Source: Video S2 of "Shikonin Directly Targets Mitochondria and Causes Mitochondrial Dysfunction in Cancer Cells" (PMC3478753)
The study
The authors treat cultured human cells with shikonin, a plant naphthoquinone that is itself fluorescent, and examine its uptake and its effects on the cells.

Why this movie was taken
To follow drug uptake and microtubule growth together in living cells. Retinal pigment epithelial (RPE-1) cells stably expressing GFP-EB3 are treated with 25 µM shikonin. EB3 binds the plus ends of growing microtubules, so GFP-EB3 (green, detected at 500–549 nm) marks growth events as comets. Red is taken to be shikonin's own fluorescence (561 nm excitation, detected at 680–780 nm). Single panel, confocal, 40x oil objective. The printed clock runs from 0 to about 6 min 9 s over 98 frames (about 3.8 s apart if evenly spaced). The exact moment of drug addition is not stated. Scale bar 25 µm.

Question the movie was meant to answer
Where and when does the shikonin signal appear in the cells, and what, if anything, happens to the number and movement of the EB3 comets over time?

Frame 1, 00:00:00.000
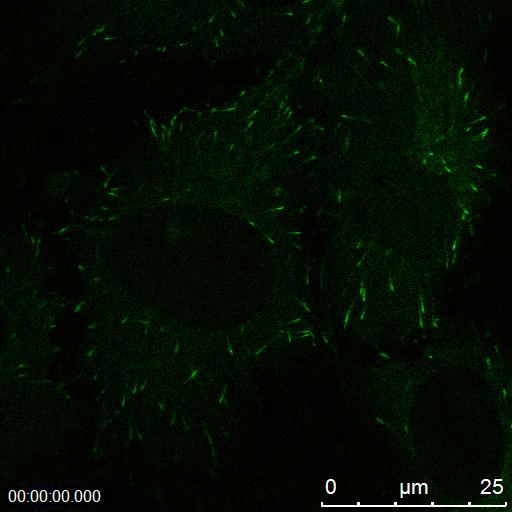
These RPE-1 cells are flat, interphase epithelial cells whose microtubules are still growing in every cell in view. Microtubules in such cells typically start at the centrosome and Golgi and extend outward, adding GTP-tubulin at their plus ends. EB3 recognises the nucleotide-dependent lattice at a growing tip and leaves as that lattice matures, so each GFP-EB3 comet marks an end that is polymerizing now; paused and shrinking ends largely lose it.

Here about 200 comets, mostly 1–2 µm long, fill the cytoplasm and point mostly along the radius of each cell, densest toward the margins. Some bend along a cell edge, and a few skirt the large, dim oval that is probably the central cell's nucleus, which excludes most GFP-EB3. The faint haze between comets is the unbound, cytosolic pool. Direction and speed cannot be read from one frame, but elongated comets rather than dots suggest brisk growth.

Shikonin's own fluorescence is not detectable inside the cells, so drug has either not arrived or not accumulated enough to be seen. This frame therefore serves as the baseline. The experiment asks where this small, lipophilic naphthoquinone collects, how quickly, and whether EB3-decorated growth falters as it enters.

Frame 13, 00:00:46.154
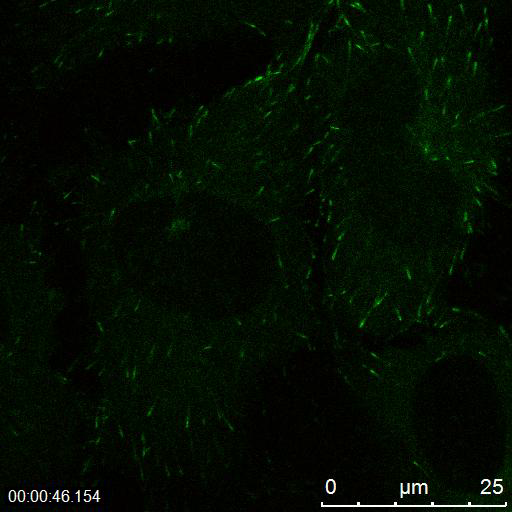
Microtubule growth continues across these cells, with no sign yet that shikonin has disturbed it. The comets of the first frame have been replaced by a new set at similar density. Tracked plus ends advance at about 0.18 µm/s (close to the mean of 11 µm/min reported for EB3 comets in untreated U2OS cells, PMC4911123), so over 46 s each would travel about 8 µm or stop growing. New growth must therefore be replenishing the population, through nucleation, rescue or both.

In the right-hand cell, GFP-EB3 keeps a bright focus in the indentation beside the nucleus, with comets around it; this is probably the centrosome region, where many microtubules start. A softer patch persists over the central cell's nucleus, perhaps a centrosome or cytoplasm in a nuclear fold. Comets still reach the margins, and some now line up along the central cell's upper edge, suggesting that microtubules bend and keep growing there.

Shikonin fluorescence remains indistinguishable from noise, so unchanged growth does not yet show that the cells tolerate the drug.

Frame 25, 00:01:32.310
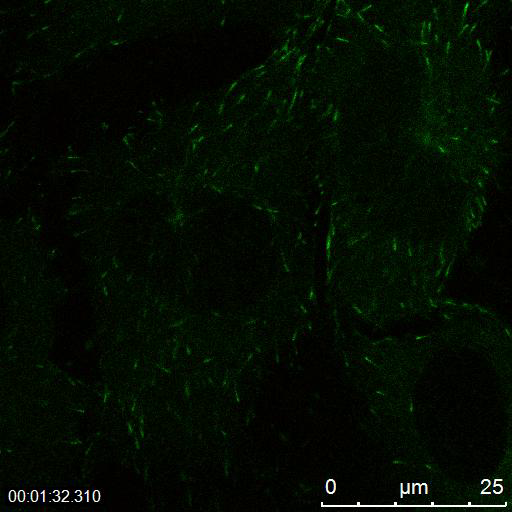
Microtubule growth persists in all these cells at 92 s, and comet density has not clearly fallen. Comets are repeatedly replaced between the cell centres and margins, so nucleation or rescue still keeps pace with loss of growing ends.

In the central cell, the GFP-EB3 patch over the nucleus stays in place relative to the cell and at times has comets arrayed around it like an aster. That favours a centrosome lying over or beside the nucleus rather than a nuclear fold. The right-hand cell also keeps its perinuclear focus, with short comets beside it.

Along the right-hand cell's border with the central cell, comets overlap into a long bright streak, probably because successive plus ends reach the margin and are guided along it. The dark gap beneath this cell is about as large as at the start, and the whole field drifts by roughly 1 µm, so nothing shows the margin retracting.

Shikonin fluorescence is still not distinguishable from noise inside the cells, so a response to accumulated drug remains untested.

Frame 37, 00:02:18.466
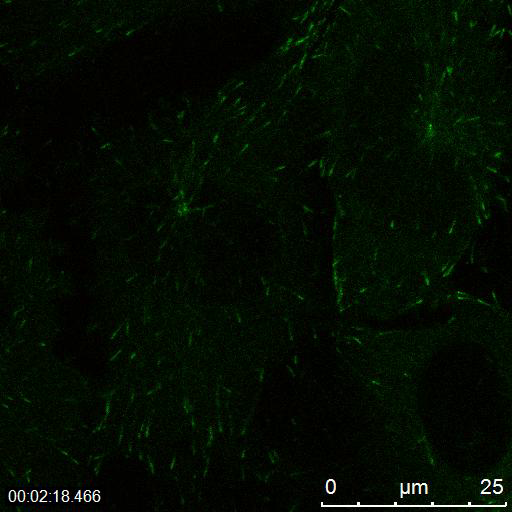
Microtubules are still growing in all these cells at 138 s, and their centrosomal origin is now clearer. In the central cell, the patch over the nucleus has sharpened into an aster, with GFP-EB3 comets radiating from a compact focus. This strengthens its identification as the centrosome. The right-hand cell's perinuclear focus brightens too and persists. Centrosomes may be nucleating more microtubules, but the central nucleus has become less distinct, so a small focus shift toward the centrosomes is as likely.

Comets keep reaching the lower margin of the central cell, and plus ends still track the right-hand cell's border, suggesting sustained growth and guidance along the cortex. At 2 min 7 s the image goes dark for one frame, and the cells return displaced by about 1 µm before partly settling back. Disturbing the dish could do this, so drug may have been added then, but nothing in the frames reports the addition. Comets after the dropout match those before it.

Overall comet density shows no clear loss. Shikonin fluorescence remains undetectable above noise, so there is still no visible uptake to relate to growth.

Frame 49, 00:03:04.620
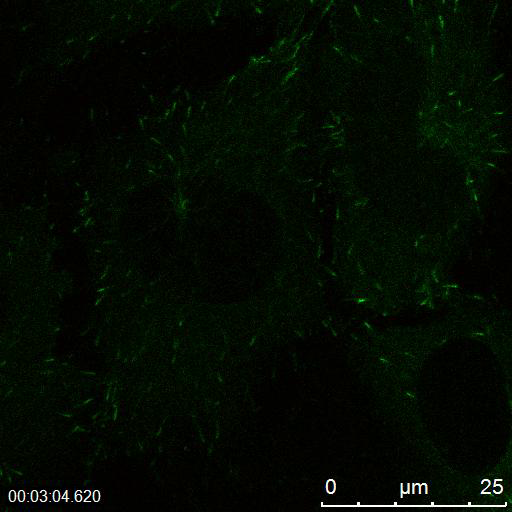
Microtubules are still growing in all these cells at 3 min 5 s, after a modest dip in their number. GFP-EB3 comets become fewer in most cells from about 2 min 30 s, reach their lowest number near 2 min 53 s, most clearly in the lower part of the central cell, and have begun to return by the latest frame. Fewer growing ends could be an early drug effect, but those that remain still advance at about 0.15–0.16 µm/s, close to the speed just before. The centrosomal signal in both cells softens while the central nucleus becomes distinct again, so focus has probably shifted. This makes focus a better explanation than increased nucleation for the earlier centrosomal brightening, and it may account for part of the dip.

Along the right-hand cell's border with the central cell, the long streak breaks up within about 20 s into separate comets, some now crossing the margin direction. Guided growth along that edge was therefore temporary, while the cell's lower corner keeps receiving new plus ends throughout.

A paler band of GFP-EB3 crosses the dim central nucleus at its centrosome, probably cytoplasm lying above or below the nucleus.

Shikonin fluorescence still does not rise clearly above noise, so the dip cannot be tied to visible uptake.

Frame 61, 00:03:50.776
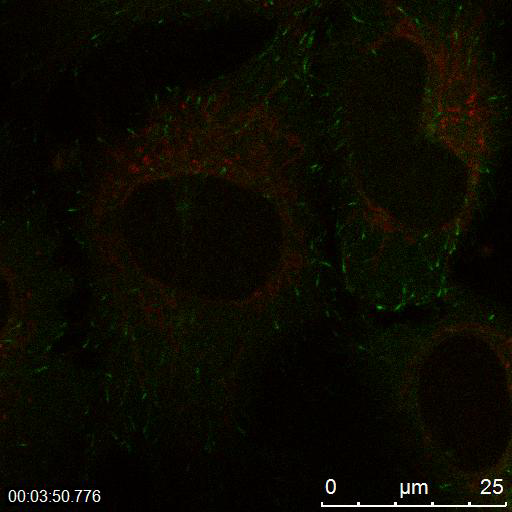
Shikonin is now accumulating inside the cells, and microtubule growth begins to slow as it does. Its fluorescence first rises above background at about 3 min 28 s, in perinuclear cytoplasm, and is plain in several cells at once by 3 min 43 s, as expected if drug is arriving through the shared medium. It surrounds the nuclei and is less than half as bright inside them, with bright spots near the right-hand cell's centrosome and above the central nucleus. A lipophilic naphthoquinone probably crosses the plasma membrane and partitions into organelle membranes, perhaps mitochondria, ER or vesicles; this pattern alone cannot identify which.

Comet number recovers from its earlier dip by about 3 min 16 s, before any uptake is visible. As shikonin rises, plus ends still advance, but their median speed drops from about 0.16 to 0.13 µm/s by 3 min 51 s, and GFP-EB3 comets become shorter and fainter, especially in the lower central cell. Slower growth with shorter comets fits less tubulin being added at each end, because a slower tip carries a shorter EB3-binding cap.

Shikonin now outlines one oval central nucleus, so the centrosome lies over or under it.

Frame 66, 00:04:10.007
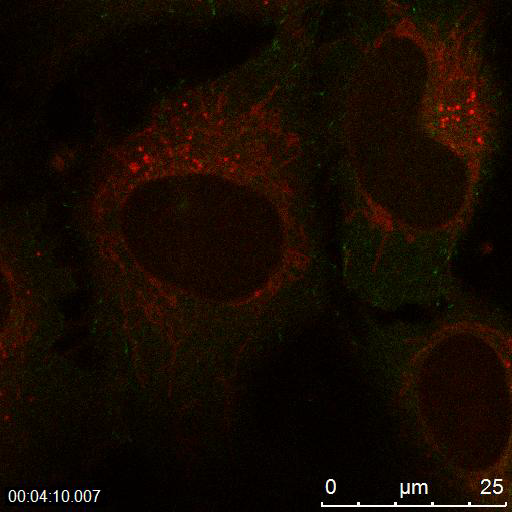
Microtubule growth is now failing across all these cells as shikonin accumulates, and it fails by slowing down. The remaining plus ends creep at about 0.05 µm/s, less than a third of their speed before uptake, and many barely move between frames. Over these 19 s GFP-EB3 comets shrink to dots and more than half fall below detection. The lower central cell loses its comets first, while the right-hand cell's lower lobe keeps some longer.

Comets that slow before they vanish indicate that polymerization itself is faltering; EB3 simply detaching from ends growing at full speed would not look like this. EB3 occupies each stretch of new lattice for only about 2 s in cultured cells (PMC8606533), so a stalled end should lose its comet almost at once. Comet loss alone does not show that the microtubules have disassembled.

Diffuse GFP-EB3 persists overall, which argues against simple GFP quenching; nuclear edges stay sharp, so defocus is unlikely.

Shikonin now picks out perinuclear threads extending into the cytoplasm, with brighter puncta. The threads are probably mitochondria, perhaps with some ER; the puncta may be vesicles or lipid droplets. Reaction with tubulin thiols or reduced nucleotide supply from impaired mitochondria could each slow growth; timing cannot separate them.

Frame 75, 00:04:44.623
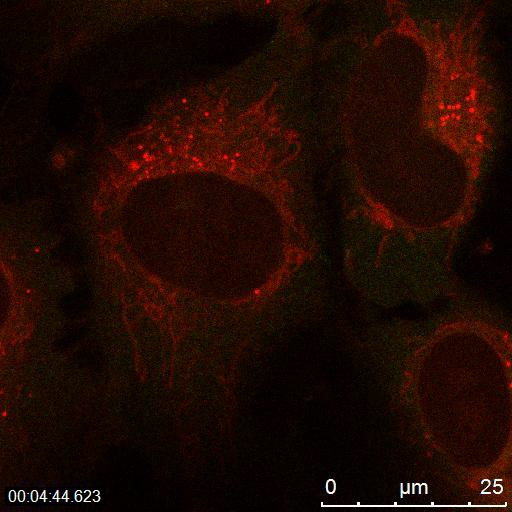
Microtubule growth marked by EB3 has essentially stopped in every cell in view. The last dot-like GFP-EB3 comets disappear over roughly the first 20 s, including those in the right-hand cell's lower lobe. The central cell's centrosomal focus dims to about half but does not vanish, and no comets leave it. New growth from the centrosome has therefore probably failed too, rather than only the older plus ends stalling.

The lobe's diffuse GFP-EB3 also dims a little, so shikonin absorption or quenching, or bleaching, may hide some faint comets. Even so, comets slow and vanish while haze remains, favouring growth arrest and loss of tip binding.

Shikonin keeps accumulating, sharpening long, curved, sometimes looped threads that look most like mitochondria; shikonin is reported to target mitochondria directly (PMC3703888). They remain extended, so the network has not collapsed, and stable microtubules may survive. Many puncta barely move over 35 s, perhaps because transport is impaired, but there is no drug-free baseline for their motion. Signal over the nuclei climbs about as steeply as in the perinuclear cytoplasm, staying near half its brightness, so drug probably enters nuclei too, although light from above and below could contribute.

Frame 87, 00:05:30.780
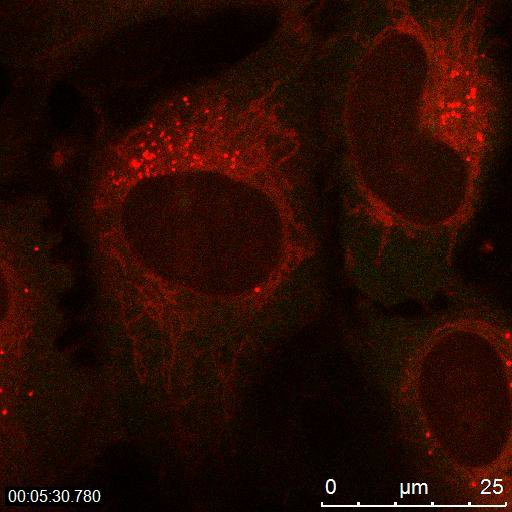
Microtubule growth marked by EB3 does not recover. No GFP-EB3 comets reappear in any cell over these 46 s, so the arrest is sustained rather than a brief pause, although dim comets could still be lost in the noise. Signal in the GFP channel creeps up even over nuclei, which exclude EB3, so shikonin probably leaks into it and the late haze is no clean measure of free EB3.

A faint GFP-EB3 focus persists over the central nucleus, where the centrosome was. EB proteins can bind centrosomes without comets, so a residual focus neither proves nor excludes nucleation there.

Shikonin is increasingly concentrated in puncta beside the central nucleus, where bright ones increase by nearly half; neighbouring cells gain few. Most hold their positions, and nearly all of the newly bright ones were already dim spots 46 s earlier, so they are probably fixed compartments filling with drug, perhaps lipid droplets or lysosomes, rather than vesicles arriving. The mitochondria-like threads keep their extent and the loop persists, but those above the nucleus stand out less from rising perinuclear haze, probably as drug spreads into other membranes; threads below the nucleus stay as distinct as before. Nuclei remain about half as bright as perinuclear cytoplasm, and the cells stay spread without obvious rounding.

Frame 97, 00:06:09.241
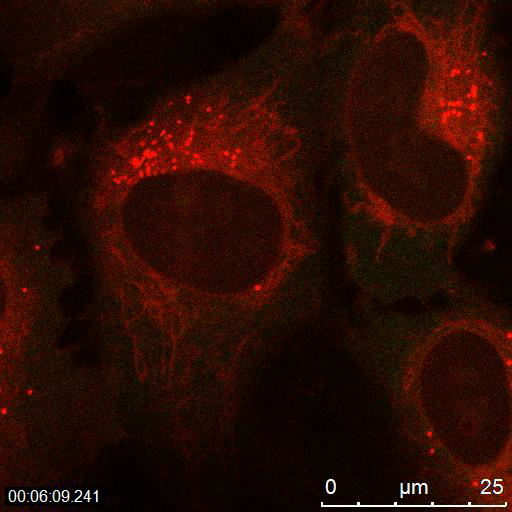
Microtubule growth stays arrested to the end of the movie: no GFP-EB3 comets return in any cell, about 100 s after the last ones disappeared. The weak focus over the central nucleus persists without an aster, so EB3 or out-of-plane cytoplasm may remain at the centrosome without detectable outgrowth.

Shikonin uptake has slowed: total signal rises about half as fast as in the previous 46 s and several times slower than when growth was failing, as if the cells are nearing equilibrium with the medium. The haze above the central nucleus and in the right-hand cell's nuclear indentation intensifies slightly, while puncta stop becoming more numerous, largely keep their arrangement and shift mainly with the field. This supports fixed compartments loading with drug. Nuclei remain comparatively dim, and the mitochondria-like threads and cell outlines are retained, so arrest has not caused visible collapse within this time.

Across the movie, comets slowed as shikonin became detectable and vanished within about a minute. That order fits a rapid drug effect, but without an untreated control or labelled tubulin, it proves neither the mechanism nor microtubule disassembly.

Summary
Microtubules in these spread, interphase RPE-1 cells grow by adding tubulin at plus ends, where GFP-EB3 binds only while growth continues. From 0 to about 3 min 30 s, roughly 200 comets at a time moved at about 0.15–0.19 µm/s, nine in ten of those tracked in the central cell heading away from the centrosome, and were continually replaced; a modest dip near 2 min 53 s recovered before uptake. Shikonin first rose above background at about 3 min 28 s and was plain by 3 min 43 s, in several cells together. It filled perinuclear cytoplasm, then marked puncta and mitochondria-like threads, while nuclei brightened in parallel to about half the perinuclear level. Comets slowed to about 0.13 µm/s by 3 min 51 s and 0.05 µm/s by 4 min 10 s, shrank to dots, and had gone by about 4 min 30 s. None returned by 6 min 9 s, although shikonin-filled puncta beside the central nucleus multiplied and cells stayed spread. Plus-end growth therefore probably slowed to a stop as drug accumulated, through an unknown route: perhaps tubulin modification or energy loss. EB3 release alone would not explain the slowing.

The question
The movie answers the question of timing clearly, and of location partly. Frames at 0 and 1 min 32 s show abundant, moving comets without detectable shikonin. At 3 min 51 s, perinuclear shikonin coexists with slower, shorter, fainter comets; at 4 min 44 s, shikonin fills puncta and threads and comets are absent; at 6 min 9 s they have not returned. Comets thus first slow, then fall to none detectable, within about a minute of visible uptake. The authors describe the same slowdown and loss, within 3 min of application. That would put addition after about 1 min 30 s; the one-frame dropout and jolt at 2 min 7 s may mark it. In their companion movie of U2OS cells with GFP-tubulin, filaments over one nucleus are still visible two minutes after shikonin appears and are mostly gone by about three and a half, so disassembly may follow growth arrest, although those are different cells and their GFP also fades. Without organelle markers, a vehicle control or labelled tubulin in these cells, compartment identity, causation and disassembly here remain unresolved. Dimming of GFP-EB3, or shikonin leaking into its channel, could hide faint late comets.

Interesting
The right-hand cell's lower lobe kept comets longer than the lower central cell, yet its overall shikonin signal at 4 min 10 s was only slightly lower. Drug exposure alone may not set when growth stops; plus ends there may be more resistant, or brighter GFP-EB3 may simply keep comets visible longer. Confidence is low, from one cell; track comet speed against local shikonin across many cells.

Shikonin puncta beside the central nucleus brightened and became more numerous while largely holding position, and most new ones had already been dim spots. This suggests fixed compartments loading with drug, perhaps lipid droplets or lysosomes. Confidence is moderate for loading, low for identity. Co-label with droplet and lysosome markers, and test whether blocking acidification prevents loading.

Mitochondria-like threads stayed extended after comets vanished, but those above the central nucleus contrasted less with surrounding haze by 6 min 9 s. Stable microtubules may still support them, while drug redistributes, possibly as membrane potential falls. Confidence is moderate for retained shape, low for these causes. Image labelled tubulin and a spectrally separate mitochondrial marker, measure potential and ATP, and compare an uncoupler alone; wash out drug to test reversibility.

